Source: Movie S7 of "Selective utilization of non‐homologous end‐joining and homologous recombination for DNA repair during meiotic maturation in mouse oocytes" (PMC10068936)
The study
The authors damage DNA in mouse oocytes with etoposide (ETP), which causes double-strand breaks, then block one of two repair pathways during meiotic maturation. B02 inhibits Rad51 and so blocks homologous recombination; SCR7 inhibits DNA ligase IV and so blocks non-homologous end-joining.

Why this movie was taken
To follow chromosomes and spindle live during maturation. The oocyte, from a 3-week-old ICR mouse, was given ETP (50 µg/ml, 30 min) at the germinal vesicle stage, then matured with B02 (50 µM). SiR-DNA labels chromosomes and SiR-tubulin labels spindle microtubules. The frames show green and red/orange signal; the text does not say which colour is which label. It is a single small view, one of two example oocytes for this treatment (upper row of Figure 5A); the file could be the other example, with the same treatment. Companion movies show an untreated control and ETP without B02. Frame interval and scale are not given, and no clock is visible in the two frames seen.

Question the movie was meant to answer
How do the chromosomes and spindle behave over time during maturation in an ETP-exposed oocyte kept in B02?

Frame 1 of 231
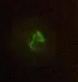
The system is a fully grown mouse oocyte leaving prophase I arrest. Normally its nucleus, the germinal vesicle, breaks down as CDK1 becomes active. The chromatin condenses into 20 bivalents, and microtubules nucleated by many acentriolar organising centres gather around them and sort into a bipolar spindle. Once kinetochores are attached and the checkpoint is satisfied, homologues separate and half are expelled in a small polar body. Here etoposide has trapped topoisomerase II on DNA and left double-strand breaks, while B02 keeps Rad51 from engaging the broken ends in homologous repair. The experiment asks whether chromosomes carrying such breaks can still condense, align and separate on a working spindle. Fully grown oocytes are known to have a weak G2/M damage checkpoint, so many resume meiosis despite breaks [PMC4659839].

At the start, the oocyte shows no bipolar spindle. The signal in view is the DNA label, which in the companion control oocytes marks the metaphase plates and separated chromosome sets. It lies in a strand and a broader wedge around a dimmer centre, so chromatin is probably condensing in, or just released from, the germinal vesicle. No separate microtubule structure stands out beside it, and the nuclear envelope's state cannot be judged.

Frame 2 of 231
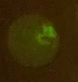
The oocyte still has no bipolar spindle, and its chromatin is probably still spread through the volume of the germinal vesicle. The DNA-labelled material has changed from a strand and wedge into a compact block joined to a fainter arc around a dim interior, and no poles or metaphase plate can be made out. The cell outline is now visible and puts this material close to the cortex. In mouse oocytes, actin-driven spindle migration usually takes hours, so a move this large in one frame more likely reflects the oocyte rolling or a change of focal plane, unless the interval is long. The frame-wide brightening is probably display scaling.

If the oocyte is about 80 µm across, the whole structure spans nearly 30 µm, about the size of a germinal vesicle. Chromatin folded around a nucleolus or along the nuclear rim would look like this. The ooplasm carries the same label faintly, probably as unbound or non-specifically held dye. Neither frame yet shows whether unrepaired breaks affect the chromosomes.

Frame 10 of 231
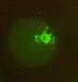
The oocyte is condensing its chromatin around what is probably the nucleolus, late in prophase or just as it enters prometaphase, and it still has no bipolar spindle. Over only three new time points the block and arc draw together and become a bright ring with a darker core. Fainter clumps and dots of DNA surround the ring, which is about 15 µm across if the oocyte is 80 µm. The chromatin gains contrast while the ooplasm does not, so display scaling alone is an unlikely explanation, though a focus change or rotation could contribute.

In fully grown mouse oocytes, chromatin commonly rims the nucleolus before breakdown of the nucleus, and condensing bivalents then come away from it. A ring with outlying clumps fits that step. The tubulin label shows no clear structure of its own, so microtubule assembly around the chromosomes has not visibly begun. Normal oocytes also pass through such a stage, so the scattered clumps are not yet evidence of broken chromosomes or of a B02 effect.

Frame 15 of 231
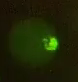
The oocyte is gathering its condensing chromosomes closer together but has not built a bipolar spindle. The ring and scattered clumps are replaced by a solid lump against the cortex, with a broken arc of clumps enclosing a dim space on its inner side. The span falls from roughly 33 to 24 µm, assuming an 80 µm oocyte. The nucleolus has probably dispersed and the bivalents are being drawn together by the first microtubules around them, although rotation could foreshorten the same structure and also explain its shift to the cortex.

By the end, the tubulin label begins to register within the lump, rising relative to the DNA label. This is a plausible start of microtubule assembly among the chromosomes, though some of it may be the DNA dye spilling into the second channel. The chromosomes show no plate. Only two new time points separate the start and end of this interval, so its tempo cannot be judged, and an effect of B02 cannot yet be separated from normal prometaphase.

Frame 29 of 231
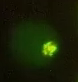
The oocyte is in a prometaphase-like state, and is probably building microtubules among its chromosomes without yet forming a bipolar spindle. The lump and broken arc merge into one knobbly cluster still about 24 µm across, while the tubulin label grows from a narrow streak between the clumps into a broad signal through the centre. It rises relative to the DNA label, and the surrounding background does not brighten with it, so local microtubule build-up is likely, even though part of this signal follows the chromosome outlines and may be spill-over from the DNA dye.

The clumps are condensed bivalents, several of them touching or grouped, around a growing microtubule ball. In normal mouse oocytes, chromosomes similarly gather around such a ball before poles form, but in the untreated and etoposide-only companion oocytes many bivalents soon show as separate dots, whereas here they stay packed together. Entanglement of damaged chromosomes could cause that, though the view and focus also differ between movies.

The cluster then rounds up gradually near the cortex, with no plate or paired poles. That is still compatible with normal prometaphase, so unrepaired breaks cannot yet be blamed.

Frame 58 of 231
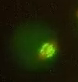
The oocyte is probably turning its microtubule ball into a bipolar spindle. The tubulin label first shows more clearly among the clumps as the cluster stretches into two rough rows, about 29 by 23 µm if the oocyte is 80 µm across. It then emerges beyond the cluster at two opposite ends, one beside the cortex and one deeper in, while the clumps draw back into a rounder group between them. Paired caps flanking the chromosomes are what tubulin at two forming poles would look like.

In normal mouse oocytes, organising centres sort to opposite ends through kinesin-5 sliding while bivalents collect around the spindle's middle. The chromosomes here still fill a broad zone rather than a plate. Bipolarity thus appears possible despite etoposide and B02; whether the chromosomes can align remains open.

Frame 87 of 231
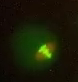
The oocyte now has a bipolar spindle and is congressing its chromosomes toward the equator, moving from prometaphase toward metaphase. The round group of clumps, about 26 µm across if the oocyte is 80 µm, first stays loose and changes shape, with some clumps lying toward the deeper pole. It then narrows steadily into a band across the spindle, roughly 24 µm long and 10 µm thick at its middle, as the tubulin caps broaden on both sides.

Most bivalents have probably become bi-oriented, with kinetochore pulling and chromokinesin pushing centring them. One end of the band remains about 16 µm thick, from incomplete alignment or a tilted plate. No detached fragment is visible, but small ones could be missed. Etoposide and B02 therefore have not prevented bipolarity or substantial congression here; faithful separation is untested.

The spindle lies off-centre, with its long axis running obliquely along the nearby cortex.

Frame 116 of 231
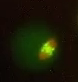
The oocyte keeps its bipolar spindle but does not hold its chromosomes in a plate, so meiosis I remains in a prometaphase-like state. The band breaks into separate clumps, partly regroups across the spindle midway, then loosens again. Its main mass ends about 14 µm thick along the spindle axis, against about 11 µm at its tightest, if the oocyte is 80 µm across, with outlying clumps reaching further toward the cap nearer the cortex. Meanwhile the tubulin caps grow more distinct and stay roughly as far apart, consistent with microtubules accumulating at the poles.

Bivalents are probably oscillating as Aurora B/C kinases release faulty kinetochore attachments and new ones form, though rolling of a tilted spindle could mimic so modest a spreading. Entangled bivalents that cannot pack into one plane would look similar without any loss of attachment.

No chromosome sets separate and no polar body appears. In other studies, etoposide damage holds mouse oocytes in meiosis I through the spindle checkpoint [PMC4659839], without measurable loss of kinetochore fibres or of tension across bivalents [PMC5665484]. Normal prometaphase is also long, so a delay caused by damage and B02 remains unproven here.

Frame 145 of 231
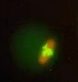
The oocyte makes a second attempt at alignment but does not hold it, so it remains in prometaphase I with a bipolar spindle. The chromosomes first draw together from their loose spread into an oblique band across the spindle, about 22 by 12 µm if the oocyte is 80 µm across. The band then becomes uneven, and a group of clumps on the side facing the cell interior reaches back toward one tubulin cap while most chromosomes stay near the middle.

The caps become more compact and move slightly apart, from about 25 to 28 µm between centres, which is modest enough for a change of tilt to explain. A spindle that stays bipolar while its plate stays rough suggests a fault in the chromosomes, either in stable bi-orientation or in packing, rather than in the poles. The companion oocytes support this: the untreated one and the one given etoposide alone hold plates whose thickness is about 0.4-0.55 of their length, whereas this oocyte mostly stays at 0.55-0.8, and the second B02 oocyte at about 0.6-0.8. Entangled or broken bivalents left by blocked Rad51 could do this, but only one or two oocytes represent each treatment.

The lagging group is one-sided and joined to the rest, so it is not anaphase. The spindle lies roughly along the cortex, with no polar body visible.

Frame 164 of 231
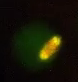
The oocyte has very probably entered anaphase I, so the long prometaphase was a delay at most, not a permanent block. The chromosomes stay in an uneven mass between the tubulin caps, drawing the lagging group partly back but never forming a narrow plate. Just before the split the mass lengthens along the spindle axis, probably the first parting of homologues. It then divides abruptly into two sets centred about 30 µm apart, if the oocyte is 80 µm across, roughly where the poles had been, while tubulin now fills the space between them.

Such a switch is expected when the checkpoint is silenced, APC/C-Cdc20 frees separase, and separase cleaves arm cohesin so homologues can part. Starting it without a clean plate suggests that the checkpoint was satisfied by attachments it could not tell from correct ones, or was weak. The tubulin between the sets is probably the central spindle. One set now lies against the cortex and the other deeper, an arrangement suited to polar body extrusion, but no polar body is visible.

The chromosomes can therefore separate broadly despite etoposide and B02. Faithful segregation is not shown: faint DNA signal flanks the midzone, and bright tubulin could hide bridges or fragments.

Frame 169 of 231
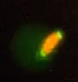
The oocyte is carrying anaphase I further: the two chromosome sets move from about 30 to 38 µm apart (assuming an 80 µm cell), now capping opposite ends of an elongated, dense central spindle. This reversal of the metaphase arrangement, in which tubulin capped the chromosomes, makes anaphase almost certain. Most of the separation comes in one step, after which the distance hardly changes while the tubulin body becomes somewhat broader.

Elongation beyond the former pole spacing points to anaphase B, probably antiparallel microtubules sliding apart through kinesin motors. The tubulin signal climbs by more than half through anaphase. The untreated and etoposide-only companion oocytes show the same rise, so it is most likely normal central-spindle bundling rather than a focus shift or an effect of damage. One set reaches the cell edge and the other stays deeper, but no furrow or polar body is visible.

Breaks left by etoposide and B02 therefore did not stop bulk segregation. No distinct DNA signal stands out in the midzone, but tubulin is bright enough there to hide a thin bridge. Faint DNA-label signal beside the deeper set could be stray chromatin or blur.

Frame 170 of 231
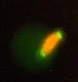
The oocyte does not visibly advance through anaphase I in this single step. Its two chromosome sets still cap the ends of the central spindle about 38 µm apart (assuming an 80 µm cell), and the tubulin body keeps its length and width, with no furrow or polar body. This probably shows the same time point repeated, or too short an interval to resolve movement, so it should not be read as a stalled spindle. The plateau I described after the main separation step may have the same cause.

The faint DNA-label signal below the deeper set blurs away while the set itself is unchanged, which suggests that part was image noise or compression. A weak spot on its outer side remains, but is too faint to call a chromosome fragment. Whether unrepaired breaks have left bridges within the midzone is still unresolved.

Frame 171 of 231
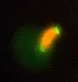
The oocyte remains in anaphase I, and its division apparatus has shifted as a unit without separating the chromosomes further. Both sets and the central spindle move together by about 6-7 µm if the cell is 80 µm across. The sets stay roughly 37-38 µm apart and the axis turns only a few degrees, while the ooplasmic haze moves much less. This could be the spindle sliding along the cortex or the oocyte rolling. It also shows a genuinely new time point, so the plateau in separation now looks partly real, with anaphase B elongation probably near its limit.

The cortical set stays bright and compact, and appears to lie at or beyond the edge of the haze, as it might if the cortex were bulging there. No membrane or furrow is visible to confirm that. The deeper set becomes fainter and less compact, probably from tilt or defocus rather than decondensation. The tubulin body is unpinched, so cytokinesis is not evident, and bridges remain untestable.

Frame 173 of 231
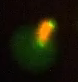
The oocyte remains in anaphase I, but its spindle now points more outward, as it would if one chromosome set were being carried into a forming polar body. After no resolvable change, the apparatus shifts in one step: the cortical set moves about 13 µm and the deeper set about 8 µm (assuming an 80 µm cell). The axis turns roughly 10° and lies closer to perpendicular to the cortex. The cortical set and much of the central spindle now project beyond the ooplasmic haze, strengthening the case for a cortical bulge. In other mouse oocytes, falling Cdk1 activity at anaphase onset triggers formin-driven F-actin that pushes the spindle into the cortex and makes it protrude [PMC6168559], so the same drive is probably acting here. The haze itself stays in place, so drift of the whole cell is not the cause, although rolling in place could still contribute.

The sets are slightly closer, about 35 µm instead of 38, which tilt could explain, so anaphase B probably has not resumed. The tubulin body tapers toward the deeper set but has no midzone pinch, and no membrane marks a furrow. Polar body extrusion is therefore likely but unproven, and bridges remain untestable.

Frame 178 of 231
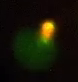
The oocyte is probably still bringing one chromosome set outward with the spindle, but the two sets now appear closer, about 25 µm apart instead of 35 (assuming an 80 µm cell). After almost no change, this happens in two steps as the axis steepens. The outer set loses its clear cap shape and overlaps the tubulin, whose visible length also shortens. Overlap together with shortening is best explained by the spindle tilting toward or away from the viewer, by roughly 45° if its true length is unchanged. Real late-anaphase shortening, as a contractile ring squeezes the midzone, could contribute; chromosomes falling back together is less likely but not excluded.

The outer set remains beyond the ooplasmic haze and the deeper set inside it, with the central spindle across the boundary. This supports an emerging polar body, but no membrane or midzone pinch demonstrates cytokinesis. The overlap also makes chromatin bridges harder to judge, so faithful separation after etoposide and B02 remains unresolved.

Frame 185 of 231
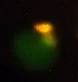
The oocyte is probably passing from late anaphase I into telophase, with its central spindle coming apart or reorganising. After a still period, tubulin fades from the stretch between the chromosome sets and concentrates around the outer set as a rounded mass. That mass then abruptly broadens into a band about 34 by 18 µm (assuming an 80 µm cell), lying along the oocyte edge, while the line joining the sets swings about 25°. Microtubules may be regrowing around this set, but an apparatus rotating into side view could look the same.

The sets appear slightly closer, about 22 µm apart instead of 26, which the same tilt could explain. The outer structure now sits on the edge of the haze rather than beyond it, which weakens my polar body reading; which set will stay in the oocyte is uncertain. No furrow or midbody is visible.

A dim stalk with both labels runs from the outer band into the oocyte, and the deeper chromosomes lie at its inner end. The etoposide-only companion oocyte passes through a very similar stage, with a bright tubulin band on one set and a dim, doubly labelled patch on the other that goes on to become the oocyte's own spindle. The stalk is therefore most likely the oocyte-side chromosomes with their microtubules and residual midzone. A chromatin bridge, as unrepaired breaks might cause, is not excluded.

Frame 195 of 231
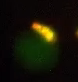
The oocyte no longer shows two distinguishable chromosome sets. They appear to close from about 22 to 12 µm apart, then overlap, as the division apparatus becomes one elongated body along the cortex, roughly 47 by 19 µm if the cell is 80 µm across. In several steps, the outer tubulin band lengthens and tilts while the dim stalk shortens and is absorbed. DNA signal then brightens in the end nearer the former deeper set, while the opposite end keeps mostly tubulin and narrows.

Because the ooplasmic haze does not brighten, the DNA increase is local: either the deeper set has come into focus as the apparatus rolled, or chromatin has gathered there with microtubules. Overlap of a polar body's tubulin with the oocyte's own new spindle would look like this; in the etoposide-only companion, the outer set's microtubules also spread into a long band along the cortex. The sets falling back together after failed cytokinesis would look similar and is not excluded. No equatorial plate flanked by poles is visible, so metaphase II has not been reached.

The slight narrowing beside the tubulin-rich end is not enough to show a furrow or midbody. Polar body formation, and any chromatin bridge left by unrepaired breaks, remain unproven.

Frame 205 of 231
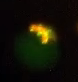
The oocyte is remodelling its microtubules into a bent, two-armed array, with DNA spread across the bend rather than confined to one end. The single body along the cortex gradually becomes an L, with arms of about 30 and 24 µm if the cell is 80 µm across. Tubulin dominates the arms, while DNA signal appears as a clump on the inner side of the bend and a broader patch facing the cortex.

Chromosomes crossing the middle of a two-armed array would fit a metaphase II spindle being assembled, which normally follows meiosis I without a nucleus reforming. The sharp bend and scattered DNA are not a normal plate, and small spots carrying both labels at the arm tips could be unaligned chromosomes. Two overlapping structures, such as an oocyte spindle and polar body remnants, or both sets rejoined on one spindle, would look similar.

The faint cortical signal could be polar body chromatin, but no separate cell is visible. Poor organisation is consistent with unrepaired breaks, without showing that B02 caused it.

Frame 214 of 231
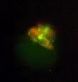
The oocyte is probably still trying to organise a meiotic spindle, but its chromosomes do not hold one plate. At first the microtubule array keeps its bent shape while DNA signal gradually resolves into an oblique band through the bend. One tubulin mass lies along the cortex, the other arm points inward, and a dimmer tubulin patch appears on the band's far side. That is briefly plate-like, supporting the metaphase II reading.

The array then spreads abruptly into a patchy, roughly triangular mass about 40 µm across (assuming an 80 µm cell), with a compact DNA clump and a second patch about 12 µm apart. The tubulin signal falls sharply in the same step, as it does in the companion oocytes when the dense telophase microtubules give way to a metaphase II spindle. With three tubulin-rich regions, "two-armed" was too simple: this could be a multipolar spindle, or a spindle overlapping a polar body and its microtubules. Because the change is so sudden, rolling may exaggerate the disarray.

The clumps are too unequal and poorly aligned to call anaphase II. Entangled or broken chromosomes could disorganise a spindle this way, but no separate polar body or B02-specific effect is shown.

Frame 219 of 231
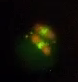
The oocyte now appears to hold two side-by-side bipolar spindles, each with its own chromosomes, which is what metaphase II assembly beside a polar body that also builds a spindle would look like. After a still period, the tangled mass resolves in two abrupt steps. The inner DNA clump moves deeper, from about 12 to 23 µm from the outer one if the oocyte is 80 µm across. Tubulin condenses into a pair of rounded masses on either side of each clump, about 24 µm apart around the inner clump and about the same or slightly less around the outer.

My multipolar reading of one array now looks wrong, and rejoining of the two sets less likely; rotation probably superimposed two spindles earlier. The outer spindle fills a rounded dome beyond the ooplasmic haze, favouring a polar body, but no membrane excludes two spindles in one cytoplasm.

The untreated and etoposide-only companion oocytes show a separate metaphase II spindle about 7 time points after anaphase; this one takes about 20, so reorganisation after meiosis I seems slow here. Neither clump forms a clean plate. Small dots beside the spindles could be unaligned chromosomes, fragments from unrepaired breaks, or organising centres, so segregation may have been imperfect without B02's role being shown.

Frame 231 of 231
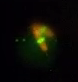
The oocyte is aligning its inner chromosomes into a metaphase II-like plate. The irregular clump tightens over several steps into a bright band across its spindle, about 16 by 9 µm if the cell is 80 µm across, while the spindle axis turns roughly 15°. Turning edge-on could sharpen it too, but small DNA spots beside the clump also disappear, perhaps joining the plate or leaving focus. Eggs normally arrest here, with Emi2 restraining APC/C, though this movie ends too soon to show arrest.

The outer chromosomes stay diffuse and dim between their tubulin masses, as in a defocused or poorly organised polar body spindle; one mass now overlaps the inner spindle. No membrane separates them.

The paired dots move away from both spindles at nearly constant spacing, so my unaligned-chromosome reading now looks less likely.

Despite etoposide and B02, this oocyte separated its chromosomes and rebuilt a plate after rough alignment in meiosis I. The untreated and etoposide-only companions aligned more tightly before anaphase, and the second B02 oocyte did not, ending with its chromosomes scattered among disordered microtubules. That points toward B02 making alignment worse, but with so few oocytes it stays tentative, and DNA repair and accurate segregation are not measured here.

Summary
A mouse oocyte divides without centrosomes: microtubules gather around condensed chromosomes, sort into two poles, align the bivalents and pull homologues apart, normally discarding one set in a polar body. With no clock, only frame numbers can time this; each time point is repeated for two or three frames. Chromatin first formed a ring, probably around the nucleolus (frame 10), then packed into a cluster near the cortex, where tubulin built up by frame 29. By 58 it probably formed two poles, and by 87 the chromosomes made a rough band. The band loosened modestly by 116, and a second was uneven by 145; no narrow plate was held. By 164 the sets had separated, and by 169 they capped an elongated central spindle. From 171 to 178 one set appeared to move outward. At 185 to 214 the arrangement was confusing, probably because two structures overlapped. From 219 two side-by-side spindles could be read. By 231 the inner chromosomes formed a compact, metaphase II-like plate, beside diffuse chromosomes probably in a polar body.

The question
Partly answered. In this oocyte, etoposide and B02 did not prevent a bipolar spindle (frames 58–87), bulk chromosome separation (161–169) or a later plate-like arrangement (231). Alignment before anaphase stayed rough (87–161). The untreated and etoposide-only companions held narrower plates, thickness about 0.4–0.55 of length, against mostly 0.55–0.8 here and 0.6–0.8 in the second B02 oocyte. If all movies share an interval and starting stage, which is not stated, anaphase came near time point 69 here and 73 in the other B02 oocyte, against about 60 untreated and 55 with etoposide alone. This points to B02 worsening alignment, but with one or two oocytes per treatment it is suggestive only. Polar body extrusion is likely but unproven because no membrane or furrow is visible. The view cannot exclude bridges, small fragments or unequal segregation, and it does not measure DNA repair.

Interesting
1. The oocyte entered anaphase without ever holding a narrow plate, while both poles persisted (frames 87–161). Bivalents may be entangled, or losing attachments. In other work etoposide left kinetochore fibres and bivalent tension intact [PMC5665484], which favours a packing fault. Confidence is moderate, since tilt could thicken a plate. Kinetochore tracking in 3D, with Mad2 imaging, would separate the two.

2. Anaphase began with the spindle lying obliquely near the cortex, and it then moved and turned outward (frames 169–178) while the ooplasm stayed in place. F-actin is known to push the spindle into the cortex after anaphase onset and to rescue asymmetry [PMC6168559]. Confidence is moderate, because rolling in place could contribute. A membrane label with cortical landmarks, plus actin inhibition, would test it.

3. The oocyte needed about 20 time points after anaphase to show separate spindles (164 to 214–219), against about 7 in the untreated and etoposide-only companions; the second B02 oocyte never did so before its movie ended. Slow reorganisation could reflect bridges or fragments between the sets, or simply an unfavourable view. Confidence is low to moderate. High-resolution DNA and membrane imaging, then chromosome counts, would test it.

